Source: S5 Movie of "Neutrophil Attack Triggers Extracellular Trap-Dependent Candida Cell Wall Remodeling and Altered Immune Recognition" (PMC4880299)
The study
The authors incubate the fungus Candida albicans with mouse neutrophils, in culture and in infected mice, and test how the encounter affects the fungal cell wall and its recognition by the immune system.

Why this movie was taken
It is part of the work on how neutrophils attack the fungus. Wild-type C. albicans hyphae carrying a far-red protein (FarRed670; channel not shown) were placed in an imaging dish with neutrophils purified from mouse bone marrow. Two dyes were present: Calcofluor white (blue), which binds chitin in the fungal wall, and Sytox Green (green), a DNA dye that cannot cross intact membranes, so it reports DNA that is outside cells or in cells with broken membranes. Blue, green and DIC (transmitted light) are overlaid in one panel. Images were binned 2x2, one every 10 min; 17 frames. Time since mixing and scale are not given for the movie.

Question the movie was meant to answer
Does Sytox Green-positive DNA or the Calcofluor white signal change along the hypha in the presence of neutrophils, and if so when and where?

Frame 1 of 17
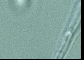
Candida albicans grows here as hyphae, chains of elongated cells that extend at the tip and are divided by septa. From other work, the wall has an outer mannoprotein layer over an inner layer in which chitin is interspersed with β-glucan (PMC7691183); the mannan hides much of the β-glucan from immune receptors such as Dectin-1. Hyphae are too long for a neutrophil to engulf easily, so neutrophils typically attach along them and release oxidants and granule proteins, and may expel chromatin as extracellular traps (NETs). The fungus can answer such damage by remodelling its wall, often by depositing chitin. The movie tests whether exposed DNA (Sytox Green) appears at the hypha and whether accessible chitin (Calcofluor white) changes there.

The stretch of hypha in view looks unattacked. One filament, probably with a second alongside, runs with smooth parallel walls. Only the first carries Calcofluor white, weakly and evenly; it is also out of focus, so this faintness need not mean that its chitin is sparse. A small refractile body on the filament could be a septum, a branch point or attached material. No Sytox Green is detectable, so no exposed DNA is evident here. The blurred rounded object away from the hypha may be an out-of-focus neutrophil, but no neutrophil is clearly in contact. The medium between is empty.

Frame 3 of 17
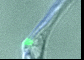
A neutrophil now seems to be attacking this hypha, and DNA has become exposed at the contact. Granular, lobed material, probably one or more neutrophils, fills the gap between the two filaments. Sytox Green first marks a small spot where the hypha meets it, then within 10 min spreads into a compact patch about as wide as the filament, with about ten times the signal. The dye therefore reaches DNA that was previously shielded or absent there. The patch could be a dying neutrophil's nucleus, an early NET, or DNA in a breached hyphal cell; its compact form does not settle which. At 10 min a second rounded, sharply rimmed cell also touches the hypha farther along. It takes up neither dye, so it is probably a neutrophil with its membrane intact.

The hypha also bends more sharply at the DNA, and its free length swings over by about 15° in the second step, probably because adherent neutrophils pull on it. Calcofluor white along the filament rises about fourfold by 10 min and then holds steady. Both walls become sharply resolved in the same step, so better focus explains at least part of this and a real gain in accessible chitin is unproven. The stain is not yet clearly concentrated at the DNA patch.

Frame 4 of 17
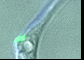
The exposed DNA stays at the bend of the hypha but changes shape. The Sytox Green patch goes from a chunky block to a longer, slanted band across the filament. It covers little more area and sends no strands along the hypha, so DNA release has not spread much in these 10 min. Soft, decondensing chromatin could be reshaped this way by a pushing neutrophil, and a collapsing dead nucleus could look similar, so its source remains open.

Beside it, the lobed material now contains a sharply outlined, rounded body. This is probably a rounded neutrophil, a swollen vacuole or a membrane bleb. It excludes Sytox Green, so any DNA inside is still shielded, and membrane failure appears local.

Hypha, neutrophil material and neighbouring filament shift together, which weakens my earlier reading of pulling; drift or movement of the whole clump would also fit. Calcofluor white runs along the hypha on both sides of the patch, with no convincing local gain in accessible chitin yet.

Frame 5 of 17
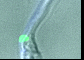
The neutrophil material between the two filaments is reorganising. The sharply outlined rounded body is gone, leaving smaller granular lobes lower in the gap. A motile neutrophil remodels this quickly, and a vacuole or bleb could collapse in the same time; movement out of focus is also possible. Sytox Green did not spread into this material, so the body's loss released no detectable DNA, and at least one neutrophil there may still be intact.

Above the lobes the gap has narrowed. The stained hypha bends less sharply, while its neighbour now kinks inward near the DNA. Drift of the whole clump cannot explain this opposite bending, so neutrophil forces on flexible hyphae again seem likely, by pulling or by no longer wedging them apart.

The exposed DNA stays at the bend, rounding up into a compact mass with a small side lobe, still without strands. Calcofluor white is brighter in a small knot on the hypha below it, but a similar spot was already there, so new chitin exposure is unproven.

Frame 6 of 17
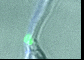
The two hyphae are still being bent at the neutrophil contact. Their far ends barely move while the DNA-bearing bend shifts toward the neighbour's side, so drift of the whole field cannot explain it. The filaments now lie almost side by side down to the DNA, then splay apart around the neutrophil material, and the neighbour kinks more sharply. Neutrophils pulling the hyphae together above, or wedging them apart below, would both fit.

The exposed DNA moves with the stained hypha, so it is probably anchored there. It is now a rounded mass with its side lobe swung lower, little larger and without strands. A permeabilised neutrophil nucleus or a compact chromatin clot fits better than a spreading NET. The lobed material below still excludes Sytox Green.

The Calcofluor white knot also travels with the hypha, at a similar distance from the DNA. That supports a fixed wall feature, such as a chitin-rich septum or local deposit, but not yet a gain in chitin exposure.

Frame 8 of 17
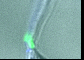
The exposed DNA is now being drawn out along the hypha. Its upper part stays at the bend, while the side lobe lengthens over two successive 10-min steps into a thick, slanted tongue running into the narrowing fork between the filaments. Sytox Green covers about 60% more area than before, yet its summed signal rises only about a tenth and its brightest core fades, so stretching of DNA already exposed explains most of the spread; a little additional exposure is possible. This weakens my compact-clot reading: soft, decondensing chromatin anchored at one end fits better. A segmented neutrophil nucleus unfolding as it dies would also fit, and there is still no web of strands to establish a NET.

The granular neutrophil material in the fork shrinks from view as the filaments close up and the neighbour's bend shifts downward. A neutrophil withdrawing could drag the chromatin with it, though collapse or loss of focus could also remove the lobes.

The Calcofluor white knot stays nearly in place and is now clearly a narrow bar across the hypha, as a septum would be, just beyond the DNA's leading end. The DNA advanced toward it, so their proximity does not show new chitin exposure.

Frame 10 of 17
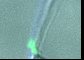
The DNA release seems to have paused. Over these 20 min the Sytox Green mass keeps its shape, a broad upper part on the hypha and a blunt tongue below, without gaining area or sending out strands. Its summed signal falls by about a fifth, so DNA is not accumulating; dye bleaching, focus or some loss of DNA could cause the fall. A dead neutrophil nucleus, or a limited chromatin release held on the wall, fits better than a growing NET, but the source remains unproven.

The neighbouring filament first kinks lower down while the DNA stays almost still. Then both hyphae, DNA and Calcofluor white knot shift together, mostly lengthwise. That later step could be neutrophil pulling, hyphal growth elsewhere or drift. Curved outlines briefly visible in the fork suggest that neutrophil material remained there, weakening my withdrawal idea.

The knot keeps its distance from the DNA, as expected of a fixed wall feature, and Calcofluor white shows no convincing gain at the DNA. At 90 min a very faint, separate Sytox Green speck appears on the stained hypha by the knot. It could be a trace of released DNA on the wall, or the first dye entry into a damaged hyphal cell.

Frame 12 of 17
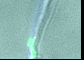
The DNA has begun lengthening along the hypha again, so the pause I described was temporary. For 10 min the mass only pinches slightly between its upper part and its tongue. In the next 10 min the tongue becomes longer and slimmer and comes to lie beside the Calcofluor white knot, while the upper part barely moves. Drift of the whole clump cannot explain this. Chromatin anchored at the bend is probably being stretched, or more of it is becoming exposed; the thinning favours stretching. It remains one cohesive band, not a web of NET strands.

The fork closes in the same step: the neighbouring hypha now runs nearly parallel to the stained one past the DNA, and the dark material between them is gone from view. A departing or collapsing neutrophil could release the wedge and draw out the chromatin, but refocusing could also hide it.

The hypha's brighter edge is mainly transmitted-light contrast, so increased chitin exposure at the DNA remains unproven.

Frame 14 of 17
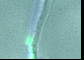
The exposed DNA keeps stretching along the hypha, pulling into two masses joined by a thinner bridge. The upper part stays at the bend and rounds up, while the Sytox Green tongue slims and straightens along the wall. Its lower end passes beside the Calcofluor white knot and leaves the field, so its full length is now unknown. Because the upper mass and knot shift slightly the opposite way, drift cannot explain this extension. Chromatin held at both ends and drawn out would fit, as would the linked lobes of a dead neutrophil's segmented nucleus. No web of NET strands is visible.

Both hyphae straighten: the neighbour's kink persists for 10 min, then largely smooths out, and the filaments swing together, most strongly far from the DNA. Neutrophil forces at this site have probably eased, or pulling has moved beyond the field.

Calcofluor white above the DNA looks somewhat stronger, but the transmitted light also dims and the stain is not concentrated at the DNA, so a local chitin response remains unproven.

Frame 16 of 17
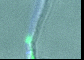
The exposed DNA stays as two masses on the hypha, and its spread within view has nearly stopped. The upper mass becomes slightly more compact at the bend, while the lower one hugs the wall facing the neighbour. The bridge between them is narrower than before, but Sytox Green still faintly joins them, and the whole signal in view falls by about a quarter. Stretched chromatin, or the linked lobes of a dead neutrophil's segmented nucleus, still fits; there is no web of NET strands.

Both hyphae now bend together beside the upper DNA mass. The neighbour's smooth curve has become an angle again, so I was too quick to suggest that forces here had eased. The filaments are probably stuck together or pulled from beyond the field, as no neutrophil is recognisable between them.

The Calcofluor white knot remains a bar across the hypha and gains no signal, so it still looks like a septum rather than a growing chitin deposit. Just past it, faint Sytox Green also lies on the stained hypha itself, apart from the lower mass. Thin chromatin on the wall, or dye entering a damaged hyphal cell, would both fit.

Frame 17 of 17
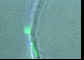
The exposed DNA now bridges the fork between the two hyphae. The whole clump has shifted lengthwise, bringing more of the lower mass into view: a slender spindle that starts beside the Calcofluor white knot, then leaves the stained wall and slants toward the neighbour. This refines my view that it hugs the stained hypha; it is probably stuck to both filaments and stretched as they splay. The upper mass stays at the bend, with only a faint Sytox Green link between them; together they span about four hyphal widths. Drawn-out chromatin fits, with no web of strands, but its source remains unproven. A thin curved outline in the fork may be a neutrophil remnant.

Fainter Sytox Green also runs along the stained hypha beyond the knot, as two thin lines that follow its sides. This could be chromatin smeared on the wall, or dye reaching nucleic acid in a hyphal cell that has lost membrane integrity; it is too weak to decide.

The knot is still a narrow bar across the hypha, as bright as before and at the same distance from the upper DNA, which favours a septum. In this movie, then, DNA becomes exposed early at the bend and later extends along the hyphae, without a convincing local Calcofluor white gain.

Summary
*C. albicans* hyphae are too long to engulf easily, so neutrophils are known to attack them from outside; the wall can respond by remodelling, including depositing chitin. At 0 min the filaments in view show no exposed DNA or clear neutrophil contact. By 10–20 min granular, lobed material, probably neutrophil, lies between two filaments, and a second rounded cell briefly touches the hypha. Sytox Green marks a spot, then a compact patch, where the lobed material meets the Calcofluor white-stained hypha. From 30 to 50 min this DNA changes shape at the bend and both filaments flex, probably under neutrophil force. By 70 min it is a tongue reaching into the fork, and it changes little to 90 min. Between 100 and 130 min it lengthens again into two masses joined by a thin bridge, while the lobed material is lost from view. By 160 min the upper mass remains at the bend and a slender lower mass spans the fork, the whole about four hyphal widths long but with only a little over half its 70-min signal. Decondensed chromatin anchored to the wall and stretched fits best. The authors call the event in this field rapid extracellular trap deployment; the movie itself reports only exposed DNA, not its cell of origin.

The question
The movie answers partly. Sytox Green clearly changes: it is undetected at 0 min (frame 1, which may not include the site), appears at the bend at 10–20 min (frames 2–3), and extends along the hypha by 70 min (frame 8) and again by 110–160 min (frames 12–17). A much fainter signal appears on the stained hypha at and beyond the knot from 90 min (frame 10). For Calcofluor white no lasting local gain is seen. The shaft brightens about fourfold between frames 1 and 2 as it comes into focus, then fades by about 40% to 90–110 min. The knot below the DNA is a narrow bar across the hypha, probably a septum, visible from 20 min (frame 3). It sharpens to a maximum at 70 min and falls back, with no gain at the end. In the study's other Calcofluor white movies (S9, S10), attacked hyphae gain broad, lasting patches; none forms here within view. The knot's site was outside the field before contact, focus changed, and the hypha beyond was mostly out of view, so a chitin response elsewhere is not excluded. Without a neutrophil-free control, causation cannot be assigned.

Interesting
1. The upper DNA mass and Calcofluor white bar keep the same separation to within about 10% from 20 to 160 min while the hypha bends and shifts. The DNA is probably anchored to a wall segment that does not lengthen (fairly sure). Flow, DNase or blocking histone–wall binding would test adhesion; marked wall positions would test growth.

2. The neighbouring filament shows no detectable Calcofluor white where it stands clear of the stained one, although it touches the same clump. A hypha without any stain would be unusual, so its chitin may be inaccessible, or it may not be a hypha at all (low confidence). The far-red channel, Z-stacks and wheat germ agglutinin staining would help.

3. DNA exposure comes in steps: early appearance, a pause, then thinning into linked masses as the hyphae move. The summed Sytox Green signal does not rise after 70 min, so mechanical stretching of already exposed chromatin explains the later spread better than fresh release (moderate confidence); bleaching or DNA loss may add to the fading. In other work, human neutrophils form compact NET-like structures with the hyphal toxin candidalysin (PMC10626426), so lack of a web does not exclude trap-like release. A segmented neutrophil nucleus remains possible, and the faint late signal on the hypha could be fungal nucleic acid. Labelled neutrophil histones, citrullinated-histone and elastase staining, and neutrophils unable to form NETs would identify the source; blocking actin after DNA exposure would test stretching.

